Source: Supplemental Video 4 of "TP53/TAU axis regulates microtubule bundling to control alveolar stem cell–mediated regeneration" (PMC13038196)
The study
The authors culture mouse alveolar type 2 cells (AT2s, small and cuboidal) on fibronectin, where they can differentiate through a transitional state towards large, thin alveolar type 1 cells (AT1s). They study how microtubules are organised during this change and test what the proteins TAU and TP53 do in it.

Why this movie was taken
It is part of the test of TP53. AT2s were isolated from tamoxifen-treated Sftpc-CreER R26R-tdTomato Trp53 fl/fl mice, so that Trp53 is deleted in them, and transduced with lentiviral EB1-EGFP, which marks the growing plus ends of microtubules. Such cells were filmed live on days 7 and 14 of culture; this is probably day 7, from the order of the videos, but the caption does not say. One panel, EB1-EGFP in grey. Frames were recorded every 1.5 s according to the methods; no clock or scale bar is printed.

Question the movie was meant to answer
In which directions, and how steadily, do microtubule plus ends grow in cells lacking TP53?

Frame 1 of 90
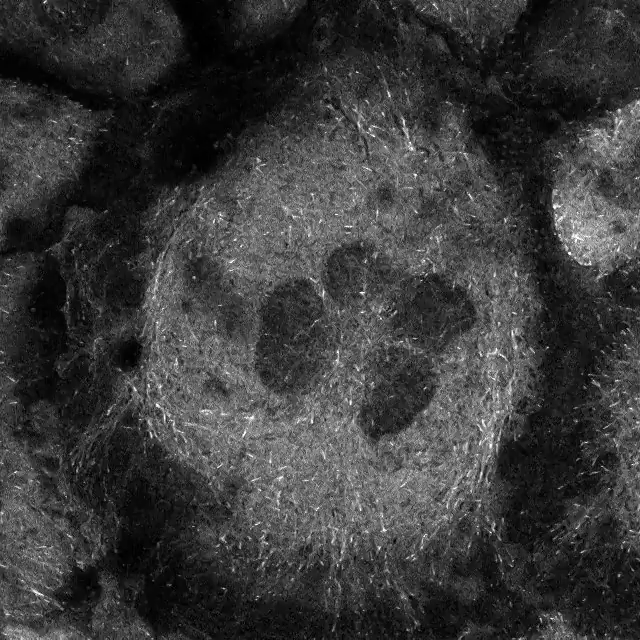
A lung epithelial cell cultured from Trp53-deleted AT2s is growing microtubules throughout a body much broader than the compact neighbours beside it, so it has probably moved some way from the small cuboidal AT2 form towards AT1. EB1 binds the stabilising cap of freshly added tubulin at a growing plus end and lets go as that lattice ages, so each short EB1-EGFP streak marks one growing end, while the haze is unbound EB1 in the cytoplasm. Pausing or shrinking microtubules are largely unmarked.

Hundreds of ends are growing at once, and no single bright focus dominates as an organising centre. In the central cytoplasm the streaks point many ways; along the two flanks they lie nearly parallel to the cell edge, and at the lower margin many stand perpendicular to it, so order seems to depend on place. Four large, smooth compartments at the centre exclude most EB1. They are probably nuclei or lobes of one. Several nuclei would fit failed divisions, after which p53 normally halts the cell cycle (PMC5287111), but vacuoles are possible without a DNA marker. A few streaks cross them, presumably on microtubules above or below.

A still gives each microtubule's axis but not its direction of growth; the coming frames will test whether neighbouring ends advance the same way, and for how long.

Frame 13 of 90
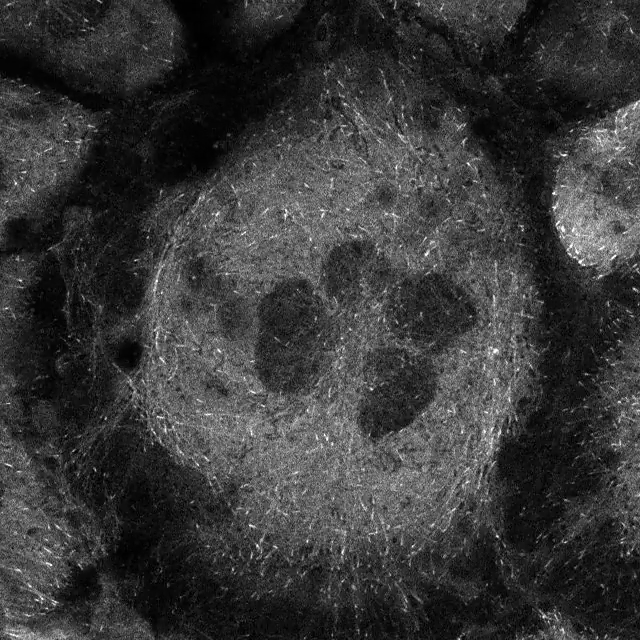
The cell grows its microtubules mainly outward. Single EB1 streaks can be followed over several frames: at the lower margin nearly all advance towards the edge, and those in the upper cytoplasm and tip mostly advance the opposite way, towards the upper edge. Minus ends therefore probably lie towards the middle of the cell. Along the two flanks, ends run parallel to the edge in both directions, so those bundles hold microtubules of mixed polarity.

In 18 s a typical end advances about a tenth of the length of the left compartment. Few streaks stay where they were, yet the same axes are kept, probably because older microtubules or cortical actin, neither labelled, guide new growth. Streak density looks similar, so ends that stop are roughly being replaced.

Two bright spots stay in place, unlike growing ends. One lies inside the right flank from the first seconds; the other, between the upper and right compartments, is bright at the start and dims after about 12 s. They could be organising sites or EB1 aggregates.

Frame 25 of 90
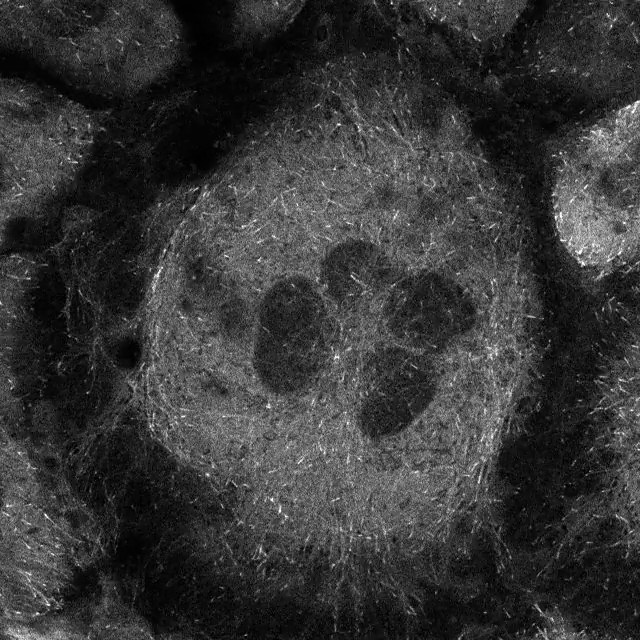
The cell keeps sending plus ends outward for another 18 s. Streaks at the lower margin nearly all grow towards the edge and those in the upper cytoplasm towards the upper edge, while both flanks still carry growth both ways. Streak density falls little. The same axes and directions now recur with new ends, so a lasting, largely polarised scaffold is more likely than chance alignment.

The bright spot inside the right flank has held its place throughout, and short streaks lie around it at several angles, like a small aster. More of the nearby ends move away from it than towards it. That favours a microtubule-organising site, perhaps a centrosome or a Golgi-linked site, over an inert EB1 aggregate, although ends passing along the flank blur the picture. The cell-wide pattern does not radiate from it, so many ends probably belong to microtubules anchored elsewhere.

Streaks keep appearing over the central compartments, whose outlines hold, consistent with microtubules running over or under nuclei.

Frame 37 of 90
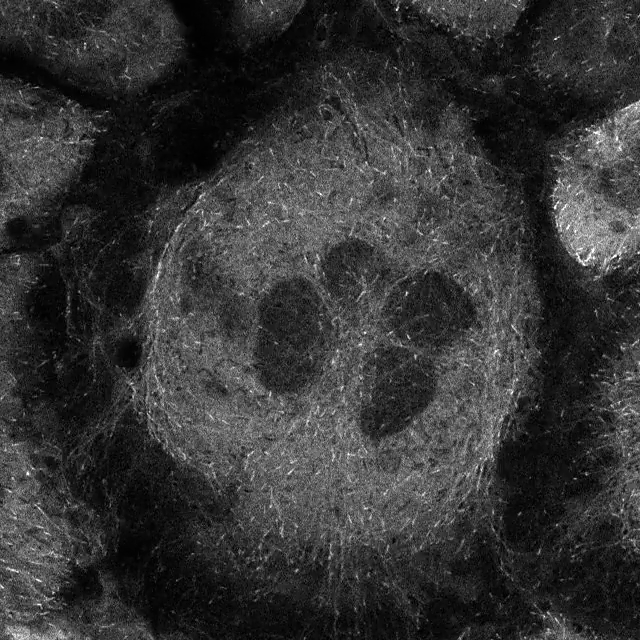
The cell keeps renewing its growing ends along the same local axes, now for about 54 s in all, and the outward bias holds. At the lower margin and in the cytoplasm behind it nearly all ends grow towards the edge, along faint straight lines that outlast single streaks. These lines may be weak EB1 binding along older microtubules or successive ends on shared tracks; either would suit an outward-pointing scaffold that guides new growth. In the flanks, ends still pass both ways.

The spot inside the right flank stays in place, though harder to tell from passing ends, and nearby ends now move away from it much more often than towards it. Near the end, a few streaks also converge between the upper and right compartments, where the early spot lay, and look like a second small aster. Two organising sites in one cell are plausible; the marker cannot say whether either is a centrosome.

The narrow cytoplasm between the central compartments carries repeated streaks along its length, in both directions, so ends there are probably channelled between nuclei.

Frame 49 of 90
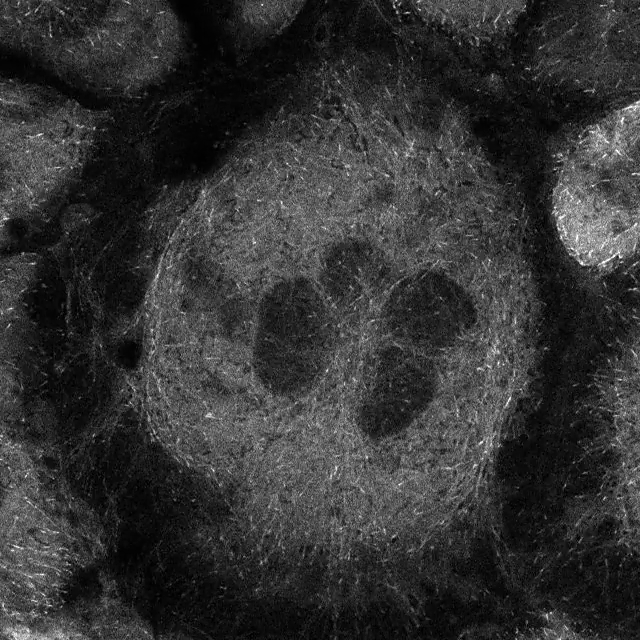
The cell keeps growing microtubules along the same local axes, now for about 72 s. In the lower right flank, new EB1 streaks repeatedly fall on long lines that follow the curved edge, and ends travel along the flank both ways. Such a lasting bundle of mixed polarity suggests growth along older microtubules or cortical actin. The lower margin differs: there nearly all ends still grow outward.

Around the central compartments, streaks and faint lines curve along the upper border of the right-hand one, while others cross it. Microtubules therefore probably both skirt and overlie these bodies, which fits stiff nuclei as obstacles but does not prove it. Short streaks again radiate from the place between the upper and right compartments.

Streaks stand out less over much of the cell, most of all at the lower margin. Most neighbouring cells brighten instead and show more streaks, and ends here advance at nearly their starting speed. A plane of focus drifting away from the substrate, which loses thin margins and gains taller cells, is likelier than bleaching or a drop in growth.

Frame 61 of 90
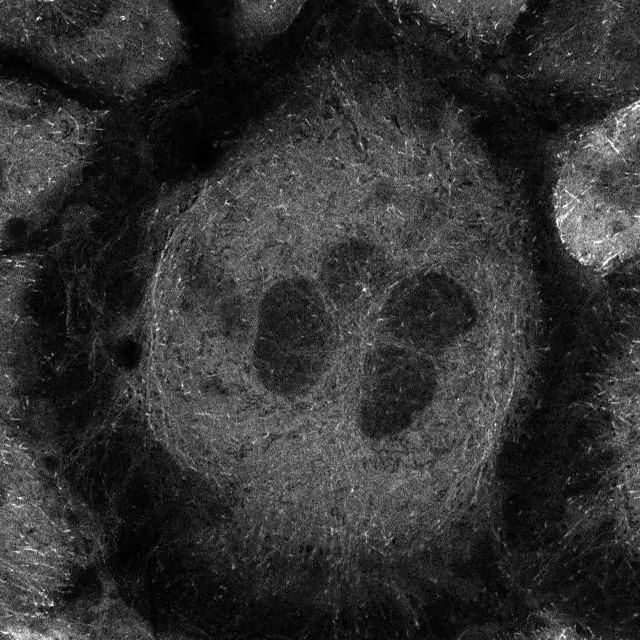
The cell goes on renewing plus ends along the same axes, now for about 90 s, still mainly outward. Changing EB1 streaks decorate the curved lines of the right flank and similar lines on the left, where ends continue to pass both ways, so these mixed-polarity bundles outlast any single growth event.

In the cytoplasm below the central compartments, streaks are now sparse against a smoother haze, while small elongated gaps in EB1 stand out more clearly, perhaps mitochondria or other unlabelled organelles. The lower right compartment also shows a fuller outline along its left side. Neighbouring cells keep brightening, so the continuing drift of the optical plane explains all three better than a local stop in growth. A thicker section through a rounded body would fit a nucleus, though not exclusively.

A bright spot flares between the upper and right compartments in the last few seconds. It lies at the place that was bright at the start and later held a small aster, so this is a recurring site rather than a new one. It could be a centrosome or another organising site; a chance cluster of ends is now less likely.

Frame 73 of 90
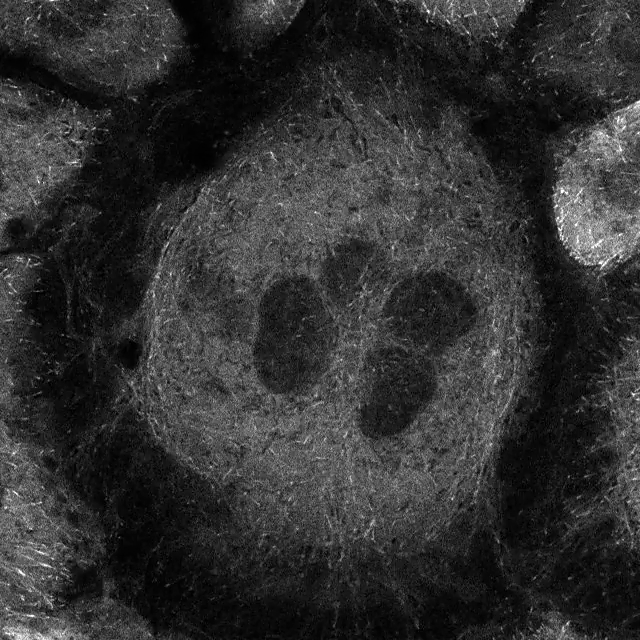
The cell keeps renewing its plus ends within the same layout, now for about 108 s. Streaks and faint lines still stand perpendicular to the lower margin, fainter than before, and the ends on them mostly grow outward. Some of these lines can be followed back towards the cytoplasm below the central compartments, so the radial array reaches well into the cell, probably as older microtubules that guide new ends. The fading continues without a reversal as neighbouring cells go on brightening, while ends still advance at much the same speed. That again points to focus leaving the thin margin rather than to slower growth.

The bright spot between the upper and right compartments fades within about 6 to 9 s, while short streaks keep passing through the same place. Flaring and fading at one fixed place fits bursts of growth from an organising site, or one near the limit of focus.

The four central compartments now have smooth, well-defined outlines, with fewer streaks over the larger ones. An optical section nearer their middle would explain this and fits several nuclei in one cell, still unproven without a DNA marker.

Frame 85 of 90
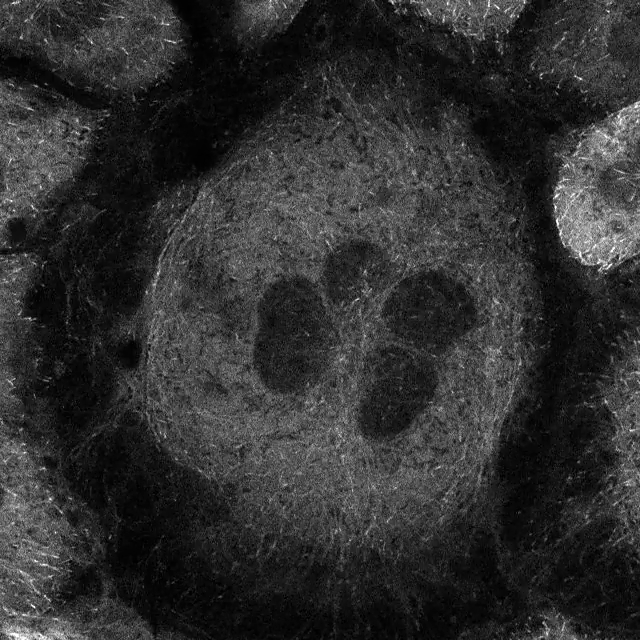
The cell keeps adding plus ends along the same axes, now for about 126 s, so its layout far outlasts the individual growth events, most of which can be followed for only some 10 to 30 s. Growth is still mainly outward, with both directions along the flanks. Few ends remain visible at the lower margin, while the upper compartment gains a fuller outline; the continuing focal drift explains both better than reduced growth, since the ends still in view keep their speed.

The spot inside the right flank is still in place, and nearby ends move away from it rather than towards it. Together with its lasting position, this makes an organising site likely there.

Between the upper and right compartments a bright cluster of short streaks returns, at the place of the earlier flares. A second organising site fits this better than chance, though ends crowded into a narrow passage could add to it. Another spot beside the left compartment lasts only a few seconds, showing that brief clusters do form.

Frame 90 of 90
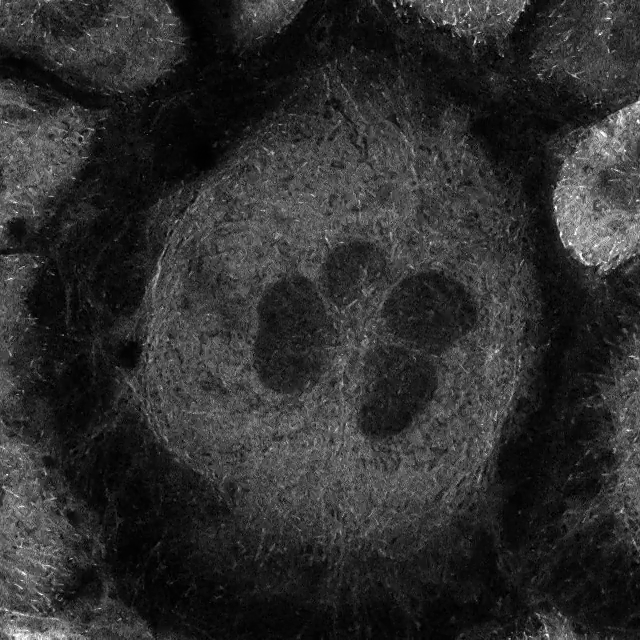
The cell ends the movie, after about 2.2 min, still replacing its plus ends within the same layout. EB1 streaks keep changing along the curved flank bundles and in the cytoplasm between the central compartments, whose outlines hold. Too few ends can be followed in these 7.5 s to judge direction afresh.

The site between the upper and right compartments stays active, as a few short streaks that shift and change rather than one fixed dot. Repeated growth there fits a nearby organising site, with some ends perhaps funnelled through the gap between probable nuclei. The spot inside the right flank is also still visible, with short streaks around it at several angles. Centrosome and Golgi markers would be needed to name either site.

This Trp53-deleted cell has thus kept stable local axes while its individual ends turned over. Its ends grew mainly outward towards the lower and upper edges, and both ways along the flanks. Single runs were fairly straight, with few visible pauses. Without a matched TP53-positive cell, none of this shows what losing TP53 changes.

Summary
A lung epithelial cell derived from Trp53-deleted AT2s adds tubulin at hundreds of microtubule plus ends. EB1-EGFP binds each fresh end as a short streak and releases as the lattice ages, so non-growing microtubules go largely unseen. The streaks run along both curved flanks, stand across the lower margin and point many ways around four central compartments, probably nuclei. Within 18 s most individual streaks have changed but these axes remain, and they are recognisable to the end at about 2.2 min. Growth is mainly outward towards the lower and upper edges and runs both ways along the flanks. Older microtubules or cortical actin probably guide new growth; neither is labelled. Two fixed sites, one inside the right flank and one between the upper and right compartments, stay or repeatedly become bright with streaks around them, and are probably organising sites. The cell dims and its streaks become harder to count throughout, by about a quarter overall and half at the lower margin. Most neighbouring cells brighten meanwhile, so a focal drift away from the substrate explains this better than bleaching. Ends keep nearly the same speed, which argues against slowing, but a modest fall in the number of growing ends cannot be excluded. The cell outline hardly changes.

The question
The movie answers much of it for this one cell. Direction depends on place. At the lower margin about nine in ten ends that can be followed grow towards the edge, and at the upper tip about eight in ten do. Over the whole cell, ends moving away from the middle outnumber those moving towards it by roughly six to one; the rest run crosswise. Along each flank the two directions are about equal, so these bundles have mixed polarity. Outward growth at the margin is also the rule in 3T3 fibroblasts (PMC6698575). As for steadiness, single runs are fairly straight, rarely pause or reverse while visible, and can typically be followed for about 17 s, the longest for about a minute. These are minimum lifetimes, because ends leave focus or cross, and EB1 leaves paused ends. Speed in micrometres is unknown without a scale bar. Without a matched TP53-positive control, nothing here can be attributed to TP53 loss.

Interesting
1. The cell contains four large, EB1-poor, smooth compartments, clearest in frames 73 and 90. They could be several nuclei or lobes of one, from failed division or fusion, perhaps tolerated without p53, which normally arrests cells after failed cytokinesis (PMC5287111). I am fairly confident they are nuclear, but unsure of their number and origin. A DNA and lamin stain, ploidy measurement and long-term filming, with controls, would test this.

2. The cell combines mixed-polarity bundles along its flanks with an outward-pointing array at its lower margin. This may reflect different adhesion or tension along its border. The pattern is clear; the cause is a guess. Imaging actin, focal adhesions and junctions with EB1, then perturbing contractility or using patterned fibronectin, would test it.

3. Two fixed sites may organise microtubules. The one inside the right flank keeps its place throughout, and about three times as many nearby ends move away from it as towards it. The one between the upper and right compartments is bright near frames 1 to 8, 61 and 85 to 90, and aster-like near frames 33 to 46. Extra centrosomes would fit a cell with several nuclei, but Golgi sites or, for the second, funnelling through the gap remain possible. My confidence is moderate that the sites are real and low on their identity. Pericentrin, centrin and Golgi markers, and regrowth after nocodazole washout, would distinguish these.

